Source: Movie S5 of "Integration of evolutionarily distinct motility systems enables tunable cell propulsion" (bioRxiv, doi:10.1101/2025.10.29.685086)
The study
The authors ask how two motility systems of this surface-moving predatory bacterium, A-motility (gliding, powered by the Agl motor) and S-motility (twitching, based on type IV pili), are used within individual cells. They combine single-cell imaging, tracking and simulations.

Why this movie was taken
It is one of the single-system mutants imaged alongside wild type. The cell is an A⁻S⁺ mutant: ΔaglQ, so the gliding motor is inactive, while the pilus system is kept. It carries PilA D71C, a cysteine version of the major pilin, labelled with Atto 565-maleimide, so the signal (greyscale) reports labelled pilin. Isolated cells lie on a 0.75% agar pad under a coverslip. HILO illumination (561 nm) detects pili within about 1 µm of the surface. Single panel, one frame every 2 s; the printed clock runs from 0 to 198 s. Playback is about 50× real time. No scale bar is visible in the frames supplied; the camera pixel is 0.120 µm at the sample, but it is not stated whether this file was rescaled.

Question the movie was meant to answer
Without the gliding motor, does the cell display pili, where and when, and what does the cell body do over this time?

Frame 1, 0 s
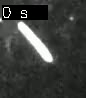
The system is a single *Myxococcus xanthus* rod left with one of its two engines. Normally the proton-driven Agl motor glides the cell along the surface from adhesion sites, while type IV pili, threads of PilA subunits, pull it from the front. From other work, the PilB ATPase builds a pilus from pilins held in the inner membrane, the thread exits through the PilQ pore at the leading pole, and once its tip sticks, PilT-driven retraction drags the cell forward and returns pilins to the membrane (PMC7541494). Polarity regulators such as MglA set which pole is active and can swap them. With ΔaglQ disabling gliding, any sustained self-propelled travel should depend on pili, so the test is whether this isolated cell deploys them and whether they move it.

At 0 s the cell lies straight and alone, except for a bright labelled object at the cropped edge near its upper pole, possibly another cell. Its body is saturated with label, probably because retracted, labelled pilins fill the membrane pool, with possible off-target dye. That glare could hide short pili, and the printed clock covers most of the ground ahead of the upper pole, so a pilus extended straight out from that pole could go unseen. No unmistakable pilus projects from the visible surroundings of either pole. The weak wisps beside the upper pole and the curved streak farther off could be out-of-focus pili, shed filaments or background, so neither the active pole nor any movement can be judged yet.

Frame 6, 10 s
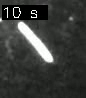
The cell is not travelling: over 10 s both poles stay in place to within frame-to-frame flicker, and the rod keeps its angle and shape. In other work, *M. xanthus* cells average about 4 µm per minute (PMC4014417), roughly a cell width in this time, so the stillness fits a dead Agl motor. It is too brief to show that the pili are failing. They may be absent, hidden by the body's glare, extended but unattached, or attached without being pulled.

The faint curved streak off the upper pole's flank persists in every frame and keeps its place and overall bend, which makes random background less likely than the first note allowed. Its outline flickers no more than the noise, so it shows no real bending. It could be a filament or bundle of PilA lying on the surface; no continuous link to the cell is visible, so shed pilin material fits better than an active pilus.

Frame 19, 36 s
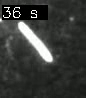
The cell is still parked at 36 s: both poles hold position within flicker, so neither gliding nor pilus retraction has produced net travel. In other work, isolated cells relying on pili alone are described as non-motile on agar because retraction needs exopolysaccharide, usually supplied by neighbours (PMC4731782), yet single gliding-deficient cells did move on softer 0.5% agar (PMC13584747), so the surface probably matters.

The one new sign is beside the lower pole, where a faint patch of labelled pilin becomes distinct by 24 s and stays through 36 s, just clear of the body. It could be the far part of a short pilus whose base is lost in the cell's glare, or a shed fragment stuck there. With no visible link to the pole, it does not yet show which pole is active.

The curved streak off the upper flank keeps its place and overall bend, with a persistent spot at its near end, as expected for shed pilin material stuck to the surface.

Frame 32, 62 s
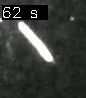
The lower pole now carries the best candidate yet for a pilus that is still attached. A short spike of labelled material is clear at its tip by 48 s and still weakly there at 62 s, continuous with the cell and up to about half a cell width long. Its polar position suits assembly by PilB through a PilQ pore, making this pole the likely active one. The spike does not clearly lengthen after 48 s, so it may be a paused pilus, a short tuft, or the base of a longer one leaving the illuminated layer. A bleb of labelled membrane could look similar.

The cell stays parked, so whatever has emerged is not yet delivering useful pull. The earlier patch beside this pole dims somewhat but keeps its place and lies off the spike's line, so it is probably separate pilin material stuck to the surface. The curved streak also remains in place.

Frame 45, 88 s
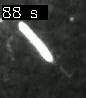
The cell now displays a pilus at its lower pole, so losing the Agl motor has not stopped it assembling PilA. At 66 s only a stub shows there; by 70 s a thin labelled filament reaches about a quarter of a cell length from the pole, and by 84-88 s about half. PilB is probably adding pilins at the base, although a longer pilus settling into the illuminated layer would also appear to grow. The earlier spike was therefore more likely the start of a pilus than a membrane bleb.

The filament seems largely free: it changes angle, is barely detectable at 80 s, lies nearly straight at 84 s and ends in a hook at 88 s. A hooked end argues against a taut pilus under PilT load, though its tip may be catching on the surface. Its base is faint at 88 s, so detachment cannot be excluded. No pilus is seen beside the upper pole, but the ground straight ahead of it is hidden, so a single active pole is likely rather than shown. The body has not advanced: display without useful traction so far.

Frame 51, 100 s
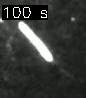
The pilus at the lower pole stays extended through this interval but gives the cell no visible pull. Its far end is still hooked at 90 s and has opened into a nearly straight line by 92-94 s, while its reach, about half a cell length, changes little beyond what unfolding the hook would add. PilB-driven growth and PilT-driven retraction therefore seem paused or too slow to detect.

Straightening could mean that the tip has caught and the pilus is under tension, but thermal bending or flow could also open a hook. The cell body does not advance, so any tension is not overcoming its hold on the surface.

From 96 s the filament dims along the same line rather than shortening toward the pole, which fits bleaching or tilting out of the illuminated layer better than retraction. Staying aligned with the pole favours continued attachment, though the faint base still allows a shed pilus stuck in place. No pilus shows beside the upper pole where the view is clear.

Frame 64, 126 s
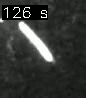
The cell has lost sight of most of its lower-pole pilus by 126 s, possibly by retraction, but has gained no travel. The filament fades to a faint trace at 110-112 s without shortening, then brightens along the same line at 116-118 s, now joined to the pole. That recovery makes bleaching a poorer explanation for the earlier dimming than tilting in and out of the illuminated layer, and the joined base strengthens the case for attachment.

At 120-124 s the part nearest the pole is clearest while a weak remnant of the far end stays where it was, and by 126 s only the stub is distinct. A pilus drawn in at its base by PilT should bring its far end closer, so a far end that fades in place fits tilting or breakage at least as well as retraction. If it was reeled in, it was without firm tip anchorage, since the body is still parked. No pilus shows beside the upper pole where the view is clear.

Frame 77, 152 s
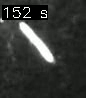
The cell makes a very small advance toward its lower pole, the first movement in the direction of its pili. The body starts to creep at about 134-136 s and stops by about 148-150 s, both poles shifting the same way by roughly a tenth of a cell width, near 0.1 µm if the camera's pixel size still applies. The labelled spots on the surface show no matching sustained shift over these seconds, so field drift does not explain it.

A faint labelled extension leaves the lower pole at 138-146 s and, at 144 s, reaches about two-fifths of a cell length. It points farther off the cell's long axis than the earlier filament, so it is a swung or second pilus rather than the same line reappearing. Its presence during the creep fits PilT shortening an anchored pilus under load, but the speed, under 0.01 µm per second, is tiny and no tip is seen to hold, so passive slippage in the fluid film remains possible. By 150-152 s only a short stub is left.

The curved streak near the upper pole fades and breaks into spots without leaving, as expected for stuck pilin material. No pilus shows beside the upper pole where the view is clear.

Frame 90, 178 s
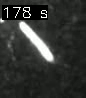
The cell keeps its small advance until about 176 s and then starts to give it back abruptly: by 178 s, within a single frame interval, the body has shifted toward the upper pole by nearly half of what it had gained, while the labelled spots on the surface do not make a matching shift. Holding still for some 25 s and then slipping back looks less like smooth settling than like a tether letting go, such as a pilus releasing its anchor so the strained body relaxes. No taut pilus is visible in the holding period, though, so a sudden passive slip is also possible.

The lower pole keeps a weak stub of labelled pilin, with only brief flickers beyond it, the clearest at 166 s. At 178 s a compact labelled spot appears a little over a quarter of a cell length beyond the pole, off the earlier filament's line. It could be the end of a pilus mostly outside the illuminated layer or a piece that has come loose; no continuous link shows.

The curved streak sharpens again at 178 s with its spots in place, so its earlier fading was not bleaching alone; focus probably contributed.

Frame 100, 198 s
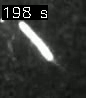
The cell finishes its backward slip and then again displays a pilus at its lower pole. The slip, begun at about 176 s, is over by 182-184 s: the body has gone toward the upper pole by about 0.15 µm in all, slightly more than it had advanced, and stays put afterwards. The labelled spots on the surface move far less. The movement is away from the pilus, opposite to PilT-driven pull, and its suddenness fits release of a strained attachment or a passive slip.

The compact spot beyond the pole is brightest at 180 s and weakens by 184 s, with another seen closer in at 186 s. A spike then forms at the pole at 186-192 s, and by 196-198 s a thin filament joined to it reaches roughly a third of a cell length, fading outward, near the line of the pilus seen at 84-118 s. PilB may be extending a new pilus, but an existing one settling back into the illuminated layer would look the same.

Over 198 s, then, this cell without a working Agl motor shows pili intermittently at its lower pole and no sustained travel. No polarity switch is seen, although the ground straight ahead of the upper pole is hidden. Pilus assembly evidently does not need AglQ; what is probably missing is productive anchorage or retraction, which one isolated cell cannot distinguish.

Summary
This *Myxococcus xanthus* rod lacks a working Agl gliding motor, so sustained self-propelled travel should depend on its pili. From other work, PilB extends PilA filaments at one pole and PilT retracts them, pulling the cell if the tip holds.

Until about 46 s the cell lies parked with no clearly attached pilus. A stub appears at its lower pole by 48 s, and a thin filament follows from 70 s, reaching about half a cell length by 84-88 s. That filament hooks, straightens by 92-94 s, dims to a trace at 110-112 s, and brightens along the same line at 116-118 s; only the stub is distinct by 126 s. A fainter extension at another angle shows at 138-146 s, and a filament about a third of a cell length long is clear at the same pole by 196-198 s.

The body creeps about 0.1 µm toward this pole (134-150 s), holds, then slips back about 0.15 µm within roughly 8 s (176-184 s). Surface-bound spots drift slowly over the whole movie but do not match either movement.

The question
Partly answered. Without the gliding motor, this cell does display pili: intermittently, at its lower pole, most clearly at 84-118 s and 196-198 s. No pilus is resolved beside the upper pole, but the printed clock hides the ground straight ahead of it, so one-pole display and the lack of a polarity switch are likely rather than proven. The body makes no sustained advance: comparing 0 s with 198 s, it is still essentially in place. In the study's companion movie of cells with both systems on the same agar (Movie S4), individual cells travel about a third to one and a half of their own lengths in 200 s.

The movie does not show whether each disappearance is retraction, breakage or tilting out of the illuminated layer, nor how many pili were made. The body's glare could hide short pili. One cell, without a PilT-deficient comparison, cannot explain why display brings no travel.

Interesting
1. The cell advances about 0.1 µm while a faint extension shows at its lower pole, holds for some 25 s, then slips back abruptly as a labelled spot appears beyond that pole. A pilus may have loaded and then let go. Confidence is high in the movements, low in the cause. Imaging beside *pilT* and *pilA* mutants would test it.

2. The filaments at 100 s and 198 s leave the pole at nearly the same angle, slightly off the cell's long axis, but the extension at 144 s points roughly 15° farther off. The pole may use more than one pilus machine, or one pilus may swing. Confidence is moderate in the angles, low in the cause. Three-dimensional imaging with labelled PilQ would help.

3. The pilus holds a similar reach from about 88 to 118 s, with dimming but no steady shortening. Extension and retraction may pause for tens of seconds, perhaps until the tip engages. Confidence is low to moderate, because focus intrudes. Faster imaging in *pilT* mutants, with and without added exopolysaccharide, would test it.

4. The curved, spotted material near the upper flank keeps its place throughout, and so does a small patch beside the lower pole once it is distinct at 24 s. They may be shed pili stuck to the surface, possibly with exopolysaccharide. Confidence is moderate that they are surface-bound, low on identity. Co-staining exopolysaccharide, and labelling PilA without the cysteine as a dye control, would test this.

